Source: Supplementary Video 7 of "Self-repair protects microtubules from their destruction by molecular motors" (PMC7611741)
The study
The authors use purified proteins, without cells, to ask whether motors moving along microtubules affect the microtubule shaft. The shaft is GDP-tubulin, not stabilised by drugs. It grows from a stable seed fixed to a micropattern on the glass, and its free end is closed with a stable GMPCPP-tubulin cap. Shaft and cap are not attached to the glass.

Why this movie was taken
It belongs to the motility assays with yeast (Saccharomyces cerevisiae) cytoplasmic dynein at 50 pM, a dose at which the motors are single dimers. Dynein walks toward the microtubule minus end when ATP is present. The assay has no free tubulin in solution. Green is the microtubule (20% fluorescent tubulin); magenta is taken to be labelled dynein, as in the matching figure, but the movie caption does not give the colours. TIRF microscopy, one image every 3 s; the printed clock runs from 0 to 381 s (the caption says 3 min). Scale bar 10 µm. Single panel.

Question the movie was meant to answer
What, if anything, happens to the microtubule over time in the presence of single dyneins, and where along its length?

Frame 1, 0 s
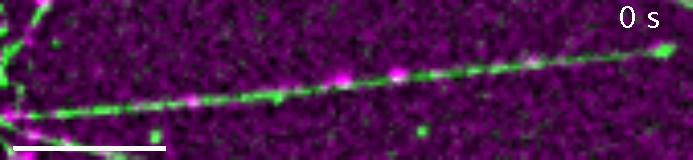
The system is a single GDP-tubulin microtubule, a metastable polymer held together only by contacts between tubulin dimers. GDP-tubulin favours a bent shape, so the lattice is strained and would peel apart rapidly from an exposed end. Here the stable seed protects one end and the GMPCPP cap, probably the brighter tip at the far end, protects the other. With no free tubulin in solution, the lattice can lose dimers but cannot replace them, so any damage along the shaft should persist or spread.

Dynein is the perturbation. With ATP, each dimer steps toward the minus end, probably the seed end here since plus ends usually grow out from seeds, and its microtubule-binding domains repeatedly grip and release tubulin. The experiment asks whether that stepping can loosen dimers from the shaft wall far from either end.

At the start the microtubule is intact: it runs nearly straight for about 44 µm from seed to cap, with no bend or clear break. Its patchy tubulin signal is expected from 20% labelling, so dim stretches are not evidence of missing dimers. Dynein is already bound at a few separate sites, including two strong spots mid-shaft about 3.5 µm apart, and more signal sits at the seed end. One frame cannot show whether these motors are walking.

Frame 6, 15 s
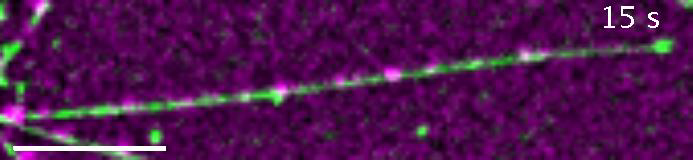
Dynein is now walking on the shaft, and the visible movement is toward the seed. This supports the earlier guess that the minus end lies there. The clearest runner starts as a weak signal just seedward of one of the two strong mid-shaft spots at 3 s and covers about 3 µm by 15 s, roughly 0.25 µm/s, ending beside the small tubulin-bright spur on the shaft. The spot behind it fluctuates but stays bound, and creeps about 0.4 µm in the same time. The strong mid-shaft motor nearer the cap also creeps only 0.3-0.4 µm, and the one farther out barely moves. These slow motors probably pause or grip tightly between steps. Dynein at the seed end fluctuates too much to show steady accumulation.

The lattice tolerates this so far: tubulin stays continuous from seed to cap, with no persistent gap or kink. The unattached cap end only sways slightly, as thermal motion would produce. Any dimers already lost would be too few to resolve here.

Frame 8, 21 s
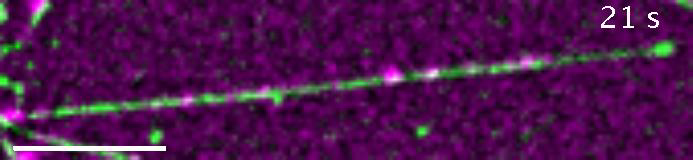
Single dyneins keep working along the shaft without visibly breaking it. The runner that had reached the small tubulin-bright spur continues past it toward the seed, covering about 0.6 µm by 18 s, roughly 0.2 µm/s; its signal then fades, so its position at 21 s is uncertain. The spur stays put as the motor passes, so it is not a complete roadblock. A motor with two binding domains can probably step around it on neighbouring protofilaments; in another assay, single yeast dyneins walked past bead-like obstacles on microtubules, though with shorter and slower runs (PMC6783262).

The strong mid-shaft motor hardly moves, and neither does the one farther toward the cap. Between them, a dynein that has been bound since the start becomes brighter and shifts only slightly seedward, so a second dimer may have joined it or its signal may simply fluctuate. The creeping motor on the seed side of the strong one is dim at 21 s, but it has dimmed and recovered before, so it has not clearly detached.

Tubulin remains continuous along the main shaft. The dim stretch beside the seed was already present and flickers, so it is not yet evidence of lost dimers.

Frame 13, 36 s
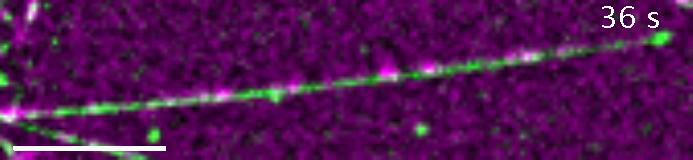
Dynein keeps stepping along a lattice that still holds together. The runner that passed the tubulin-bright spur is still bound: it goes from just seedward of the spur to almost 3 µm farther on in 15 s, about 0.2 µm/s. Its dimming at 21 s was therefore a fluctuation, not loss of the motor. New dynein signals appear on the cap side of the spur at 24-27 s, probably dimers landing from solution, and then weaken or shift only slightly. The strong mid-shaft motor, its neighbour and the one farther toward the cap stay almost in place, consistent with long pauses.

Between 30 and 33 s the free cap end swings sideways by nearly 1 µm and stays there at 36 s. The shaft takes this up as a gentle curve, without a sharp kink. Thermal bending of a long, unattached polymer is enough to explain this; local softening cannot be excluded. Tubulin remains continuous, and the dim stretch near the seed still flickers without widening.

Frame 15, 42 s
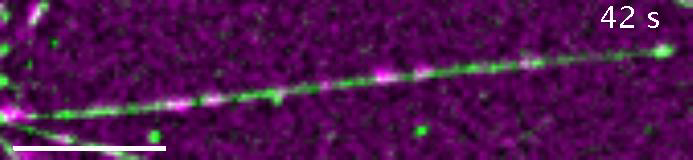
Two dyneins are now walking in file along the seed-side shaft, and the lattice still holds beneath them. The runner continues seedward but slows to about 0.15 µm/s. Nearly 2 µm ahead of it, a site that has carried a weak, stationary dynein signal since the start brightens at 39 s, and by 42 s the bright signal has moved about 0.6 µm toward the seed. Either that dimer has begun to walk or another dimer landed beside it; the runner itself would have had to jump much faster than it has been walking. The neighbour of the strong mid-shaft motor advances about 0.6 µm between 36 and 42 s while the strong motor barely moves, so this dimer's earlier stillness looks like a pause rather than permanent sticking.

Between 39 and 42 s the free cap end swings sideways by about 0.9 µm, bending mainly the outer shaft while the seed-side half stays in place. The bend is gentle, as expected of an elastic polymer moved by thermal forces. A faint break beside the cap at 39 s is gone by 42 s, so it is no evidence of lost dimers.

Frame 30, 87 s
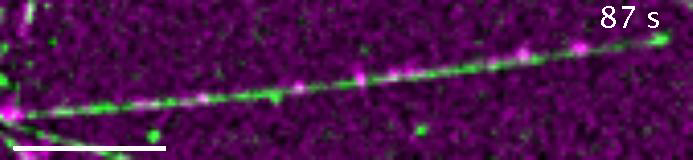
Dynein works along almost the whole shaft at very different speeds, and the lattice still holds. A motor that becomes clear about 2 µm from the cap at 72 s, probably newly landed, walks about 3 µm seedward by 87 s. It goes fast at first, near 0.3 µm/s, then at about half that. The strong mid-shaft motor and a dimmer one seedward of it each advance 1.5-1.8 µm in 45 s, so their stillness earlier was slow stepping rather than simple long pausing. The motor farther toward the cap barely moves. Of the two in file near the seed, the leader walks on for about 4.4 µm by 60 s, roughly 0.25 µm/s, and then fades, while the runner behind it slows to a stop by 48 s. A dynein signal stays at that point through 87 s, so one motor can switch from fast walking to a long stall.

The stretch beside the cap thins at 57 and 78 s but shows weak tubulin again at 87 s. Sparse labelling, or the free end leaving the evanescent field, could explain this. The cap stays in line with the swaying shaft, so lasting damage is not yet evident.

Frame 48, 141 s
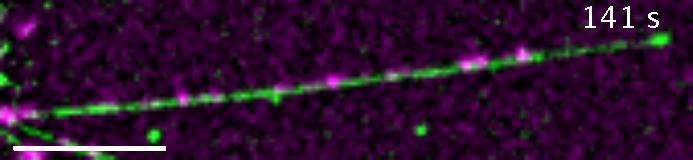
Dynein keeps stepping, but the microtubule still holds, now 141 s into the assay. The strong mid-shaft motor creeps steadily, about 1.8 µm seedward in 54 s (0.03 µm/s), while the one farther toward the cap stays fixed. Such different speeds on one lattice suggest that the motors themselves vary, or that some are partly inactive or gripping tightly. Fast motors do get past the fixed one: a dynein about 3 µm capward of it at 120 s comes within about 1 µm at 126 s, appears on its seed side by 129 s, and is nearly 4 µm beyond it at 141 s, a steady 0.3 µm/s. Exchange between two dimers at the fixed site would look similar, but the unchanged pace favours one motor walking by on other protofilaments.

Between 105 and 114 s the cap swings about 1.4 µm sideways, then returns. The shaft follows in a smooth curve, which argues that it still connects seed and cap. The stretch just before the cap carries about half the tubulin signal of the rest of the shaft, as it has from the start. That steadiness fits sparse labelling better than a growing weak site.

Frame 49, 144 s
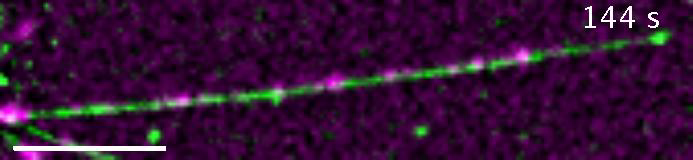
The patch of dynein seedward of the fixed motor now separates into two signals, so it probably held at least two dimers rather than the single walker I inferred at 141 s. They were about 1 µm apart and are about 1.7 µm apart at 144 s. The leader advances roughly 0.9 µm toward the seed in 3 s (about 0.3 µm/s) and dims, while the trailing one moves only about 0.2 µm. The simplest reading is that each dimer steps independently at its own pace; a detachment and a new landing within the same 3 s cannot be excluded. The fixed motor and the strong mid-shaft motor stay essentially in place.

Tubulin remains visible along the stretch the leader has just crossed, so its passage leaves no resolvable damage. Beside the cap, faint tubulin reaches almost to the tip, as before, and the cap barely moves, though loss of a few dimers would escape detection.

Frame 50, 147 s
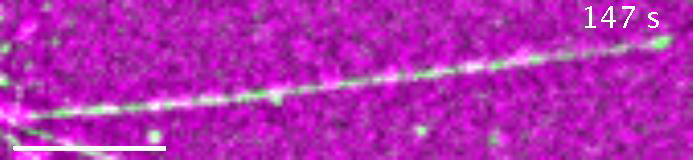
The microtubule still holds from seed to cap, and nothing in this interval shows that dynein has damaged it. Background rises across the whole field within one 3 s step, on bare glass as well as on the shaft, and it rises in the tubulin channel as well as in the dynein channel. No tubulin was added and free dynein could not raise the tubulin background, so a change in illumination, stray light or display scaling is the likely cause, not a burst of motors binding the lattice. No new discrete dynein spot on the shaft can be identified with confidence.

Against this background, single dimers are hard to follow. The trailing motor seedward of the fixed one probably advances about 0.5 µm, while the leader and the strong mid-shaft motor cannot be placed well enough to give speeds. The paler look of the shaft and seed likewise does not report denser dynein.

Tubulin remains visible along the shaft and, faintly, up to the cap, which shifts only about 0.3 µm sideways, within its usual thermal sway.

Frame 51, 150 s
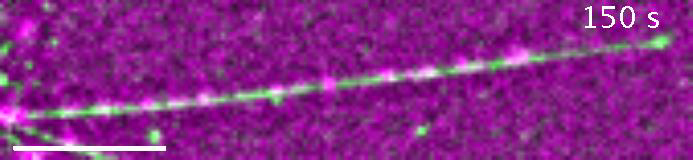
Single dyneins are again resolvable on an intact lattice, now that the diffuse signal in the dynein channel has partly fallen, on the shaft and bare glass alike. The tubulin background is still raised too, so this remains a field-wide imaging change and the fall does not report motors leaving the microtubule. Roughly eight discrete dynein signals stand out between the seed and the fixed motor. Most were probably just hidden at 147 s, and the raised background may lift weak ones, so their number is no evidence of new landings.

The motors keep their separate paces. A mid-shaft signal shifts about 0.7 µm toward the seed (roughly 0.2 µm/s) and may be the earlier leader, while its seedward neighbour moves only about 0.2 µm. One of these could also be a new landing.

The outer 7-8 µm of shaft carries no clear dynein. Its tubulin is thin but reaches the cap, which barely moves, so there is still no sign of a break, there or beneath the motors.

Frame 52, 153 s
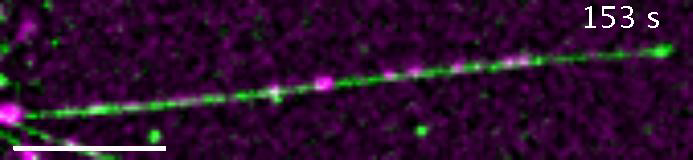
The lattice still holds while single dyneins keep stepping. The diffuse signal has now gone from shaft and bare glass alike, in the tubulin channel as in the dynein channel, so both return together to their level before 147 s. That confirms a passing imaging change rather than a burst of free dynein. Several weak seed-side signals that stood out at 150 s are now barely visible; they were probably raised by background, though some dimers may have detached.

The clear motors remain on the shaft. The strong mid-shaft motor and two signals between it and the fixed motor each shift about 0.3-0.5 µm seedward, roughly 0.1-0.2 µm/s, while another between them stays put. The fixed motor's patch looks elongated, perhaps because two dimers sit there.

The cap swings about 0.6 µm sideways and the outer shaft follows in a gentle curve. Its tubulin is thin and patchy but continues nearly to the cap, and the dim stretch beside the seed has not clearly widened, so no break is evident.

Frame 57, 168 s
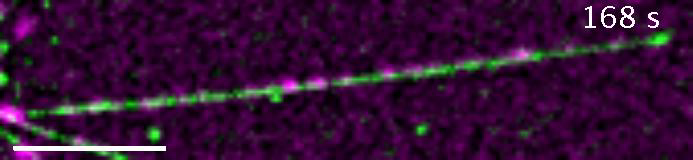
Fast dyneins share the intact lattice with slow ones, and one probably overtakes. A motor between the strong mid-shaft and fixed motors closes on its nearly still seedward neighbour, merging with it by 159 s. A weaker signal then emerges on the seed side, about 1.6 µm ahead by 165 s, while the neighbour stays put. Passing on another protofilament is the simplest reading, though exchange or a new landing remains possible.

The strong mid-shaft signal dims and elongates by 162 s, then two signals stand there, nearly 2 µm apart by 165 s. It may have held two dimers rather than the single motor I assumed, but a landing just ahead of it would look similar.

Weak dynein appears on the outer shaft and seems to drift seedward, so motors now reach the stretch I called empty at 150 s. Tubulin beside the cap thins at 165 s but reconnects by 168 s, as the cap swings about 0.8 µm with the shaft following. No lasting break is evident.

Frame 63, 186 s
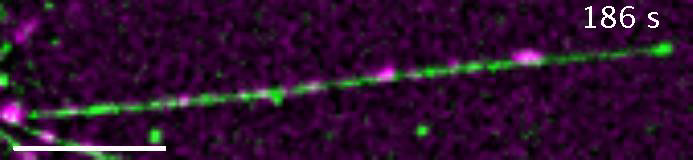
Dynein traffic along the shaft is uneven, with fast dimers meeting slow ones, and the lattice still carries it without a clear break. The dimer that had moved ahead of the strong mid-shaft motor walks past the tubulin-bright spur: it lies about 1 µm cap-side of the spur at 168 s, reaches it by 174 s, and is 1.5-2 µm seedward of it by 183 s, about 0.2 µm/s. The strong motor behind it brightens briefly at 177 s and then dims, but it stays bound and has crept only about 0.5 µm by 186 s.

Farther toward the cap, two dyneins separated by over 1 µm at 171-174 s become one strong signal by 186 s; the rear one probably caught up. The fixed motor's patch extends capward from 180 s and brightens. A dimer on the outer shaft, about 2.4 µm capward of it at 174 s, had been approaching, so it probably slowed or stopped behind the fixed motor.

Tubulin thins just cap-side of the spur at 186 s, but this region has flickered before. The cap swings about 0.7 µm and the shaft follows smoothly.

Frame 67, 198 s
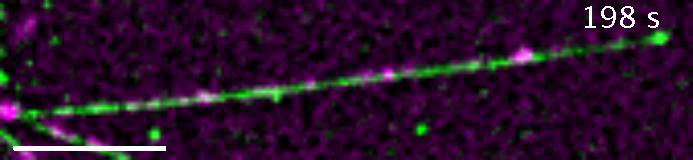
Dyneins of different speeds briefly meet and then part on a lattice that still holds. The strong mid-shaft signal, which I took for two dimers merged by 186 s, dims and lengthens by 192 s, then resolves into two signals about 1 µm apart. The seedward one moves slightly farther ahead by 198 s while the other stays put. This fits one dimer catching up with another and then walking on, perhaps along a neighbouring protofilament, though a fresh landing could look similar.

The dimer that passed the spur keeps going on its seed side, covering about 1.8 µm between 189 and 198 s, roughly 0.2 µm/s, with a dim spell on the way. The fixed motor shifts only about 0.3 µm.

Tubulin is continuous again cap-side of the spur, so the thinning at 186 s was flicker. The outer shaft remains faint and patchy, but it follows the cap smoothly as that drifts about 0.7 µm sideways, so seed and cap are probably still connected.

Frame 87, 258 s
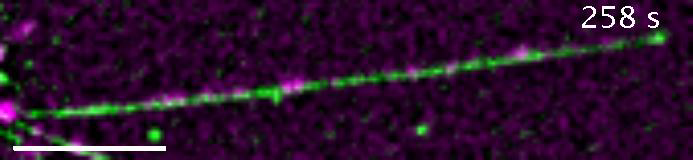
Dynein now carries its walk down to the seed, across the dim stretch beside it. One dimer can be followed in nearly every image from about 8 µm to about 2 µm along the shaft between 216 and 237 s, a steady 0.3 µm/s, and it merges with the dynein already gathered at the seed end. Its crossing requires at least some intact protofilaments there, so sparse labelling is more likely than a gap. The dim stretch has not widened.

Cap-side of the tubulin-bright spur, a walking dimer closes on the strong, slowly creeping mid-shaft motor at about 0.1 µm/s, from nearly 2 µm behind it at 228 s to under 1 µm at 240 s. The two merge from 243 s, and by 258 s the signal lengthens toward the seed as one of them starts to move ahead. The faster dimer has probably stepped past the slower one. The fixed motor stays put but dims by 258 s, through bleaching or loss of a companion dimer.

The cap swings about 0.6 µm and returns with the shaft. No break is evident.

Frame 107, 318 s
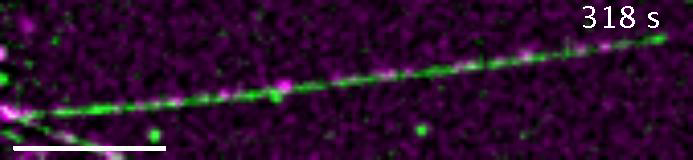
Dynein keeps walking and stalling, and the microtubule still has no resolvable break after more than five minutes. The faster of the two dimers that had merged cap-side of the tubulin-bright spur walks on, passes the spur by about 264 s and is 3-4 µm beyond it at 318 s, slowing to roughly 0.05 µm/s. The strong mid-shaft motor it left behind creeps only about 0.2 µm seedward between 288 and 318 s, several times slower than before, as it nears the spur. The spur may hinder this dimer, although others have passed it, and tight binding would look the same.

The fixed motor's signal recovers by 267 s and dims again by 318 s. Bleaching alone therefore does not explain the dimming at 258 s; fluctuation or exchange of a companion dimer is likelier. Weak dynein also appears on the outer shaft, 3-5 µm from the cap, probably from new landings.

Tubulin in the dim stretch beside the seed drops out at 279-288 s, reconnects faintly at 297-309 s, and thins again by 318 s. Its average level is the same as at the start, which argues against a growing gap, though small lattice losses would escape detection.

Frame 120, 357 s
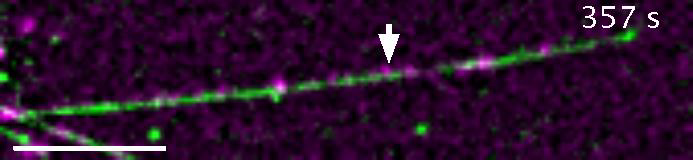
The lattice has now failed along the shaft, between 354 and 357 s, after almost six minutes under walking dyneins. At 354 s tubulin is still continuous; at 357 s a gap of about 1.5 µm lies roughly two-thirds of the way from seed to cap, 9-10 µm capward of the spur, just beyond the added arrow. The cap-side piece has also moved about 2 µm seedward, so about 3 µm of lattice is already missing. It still lies in line, perhaps tethered by a few protofilaments or by dynein.

The seed and cap protect only the ends. Unreplaced dimer losses probably accumulated until the strained lattice opened, but tubulin here shows no earlier decline and the last bend is within the usual sway. Several dyneins had crossed this stretch, one probably during 348-357 s, ending at the gap's seedward edge. This fits motor-driven damage, but microtubules without free tubulin also fall apart spontaneously (PMC13159159), and photodamage remains possible without a motor-free control.

Earlier, a tubulin-bright particle appears near the seed at 324 s, travels about 3 µm along the shaft to the dynein cluster by 345 s, near 0.17 µm/s, and is gone by 348 s. It may be a stable tubulin fragment carried by dynein, though no dynein signal clearly rides with it.

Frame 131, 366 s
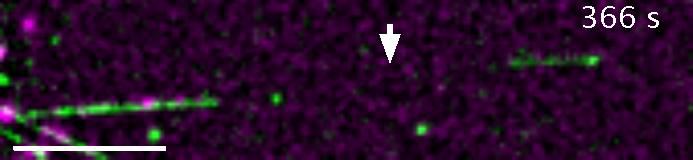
The microtubule has broken mid-shaft, and both newly exposed GDP-tubulin ends are depolymerising, which confirms the failure seen at 357 s. At 360 s the cap-side piece has moved another 2 µm seedward, about 4 µm in all, yet still lies in line across a gap of about 1 µm, so it is probably tethered. By 363 s the gap is about 6 µm. The seed-side piece, which by the direction of dynein exposes a plus end, loses 3-4 µm over 360-363 s and 7-8 µm over the next 3 s, while the cap-side piece loses about 2 and then 5 µm. Ends in this study's kinesin assays shrink at roughly 1 µm/s, including one opened by losing its cap, so only the fastest steps here stand out; prior lattice damage may contribute. Seed and cap persist, so loss runs outward from the break toward both.

Dynein disappears with the tubulin beneath it, including the strong signal on the cap-side piece and the motor at the spur, but stays bound to the surviving seed-side shaft. The spur remains after the shaft has gone, so it was glass-bound tubulin rather than part of the lattice, as I had implied.

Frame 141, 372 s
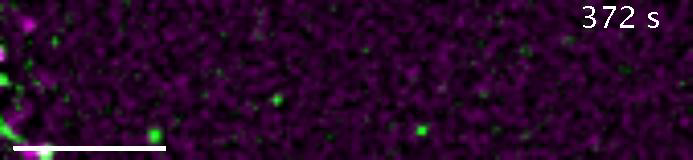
Depolymerisation has run through the rest of the GDP shaft, so a single mid-shaft break has cost the whole microtubule. The seed-side piece, still about 14 µm long at 366 s, loses about 6 µm from its broken end by 369 s and its last 8 µm or so by 372 s. That is 2-2.7 µm/s, similar to the previous interval. The shrinking end crosses the dim stretch beside the seed without arrest.

The cap-side piece disappears between 366 and 369 s. Its GDP part probably depolymerised and the stable, now untethered cap diffused away, though the whole piece could have drifted off.

Dynein on the shaft vanishes with its track. The strong dynein signal at the seed end persists at 369 s but is out of view at 372 s; it may have come loose or swung out of the evanescent field, and one image cannot tell. In the same 3 s the oblique neighbouring microtubule that ran out from this dynein-rich site also disappears, and a short tubulin segment beside it changes angle. The whole junction probably shifted, and the neighbour either depolymerised or left the field. The former spur persists, confirming it is glass-bound.

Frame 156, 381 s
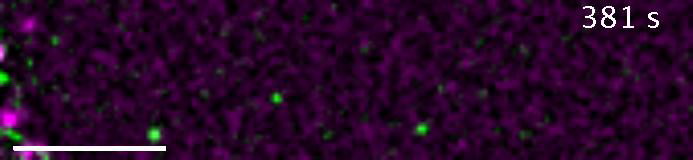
The microtubule does not regrow: no tubulin reappears where the shaft stood, as expected when dimers released by depolymerisation dilute into a solution with no free tubulin to rebuild it. The oblique neighbour does not return either. The former spur and the other glass-bound tubulin spots remain, so the loss was specific to microtubule lattice and not a general fading of tubulin signal.

Dynein reappears strongly beside the former seed end at 375 s and stays there through 381 s, so its absence at 372 s was brief. The motors more likely remained on a stable seed or stub that moved out of the evanescent field, though new dynein could have bound. The neighbouring tubulin segment also changes angle between 372 and 375 s, which fits movement of untethered ends there. Little tubulin overlaps this dynein, so the seed itself is not resolved.

Overall, the microtubule failed along its shaft, away from both protected ends, with single dyneins present; the movie alone cannot prove that they caused it.

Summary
A GDP-tubulin microtubule is stable only while its ends are protected, here by the seed and the GMPCPP cap. With no free tubulin, lost dimers cannot be replaced. From the start, separate dyneins occupied the shaft and walked toward the seed, so the minus end probably lies there. Fast motors moved at about 0.2-0.3 µm/s, while others crept at 0.03 µm/s or stayed put. Fast ones repeatedly met slow ones and moved on, and one could be followed across the dim stretch down to the seed. For almost six minutes the shaft carried this traffic without a resolvable lasting break. Thin stretches beside the seed and cap kept the same average tubulin level from the start, and the shaft bent smoothly as its free cap swung.

Between 354 and 357 s tubulin disappeared mid-shaft and the outer piece shifted about 2 µm seedward. By 363 s a gap of about 6 µm separated two pieces, and both shortened from the break. The cap-side piece was gone by 369 s, the rest of the shaft by 372 s, together with an oblique neighbouring microtubule at the seed end. Dynein left with its track, and nothing regrew by 381 s.

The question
The microtubule broke within its shaft, about two-thirds of the way from seed to cap, and was then lost in about 15 s. The movie answers what happened and where clearly: the shaft was continuous at 354 s, gapped at 357 s, shrinking from the break over 360-372 s, and absent at 381 s. Why it broke is answered only partly. Several dyneins had walked over this stretch, one probably within the last 9 s, which fits motors removing dimers until the lattice opened, but no dimer loss is resolved beforehand. One microtubule without a motor-free control cannot exclude spontaneous breakage, which is known for microtubules without free tubulin (PMC13159159), or photodamage.

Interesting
First, the broken ends shrank at up to 2-2.7 µm/s on the seed side and 0.7-1.8 µm/s on the cap side. In this study's kinesin assay, one uncapped end shrank at about 1 µm/s, so part of this speed is ordinary for the assay. Earlier lattice damage could explain the rest, but with low confidence: only one microtubule was seen, and the motors differ. Severing capped shafts by laser with and without dynein would test it.

Second, dynein speeds differed about tenfold on one lattice, and the nearly fixed motor sat several micrometres capward of the break, while walking motors crossed the break site. Stepping may therefore matter more than prolonged gripping. The speed differences are fairly certain, that inference speculative. Mapping breaks against single-motor tracks, with non-stepping dynein as a control, would test it.

Third, dynein at the seed end grew almost twofold over the first two minutes, as walkers headed there, and was present again at 381 s after the shaft had gone. A tubulin-bright particle also travelled along the shaft to this site between 324 and 345 s, at about 0.17 µm/s, perhaps as dynein's cargo. Motors may collect and remain on the minus end or seed, though nearby microtubules make this only moderately likely. A separately labelled seed and photobleaching recovery would distinguish retention from exchange.

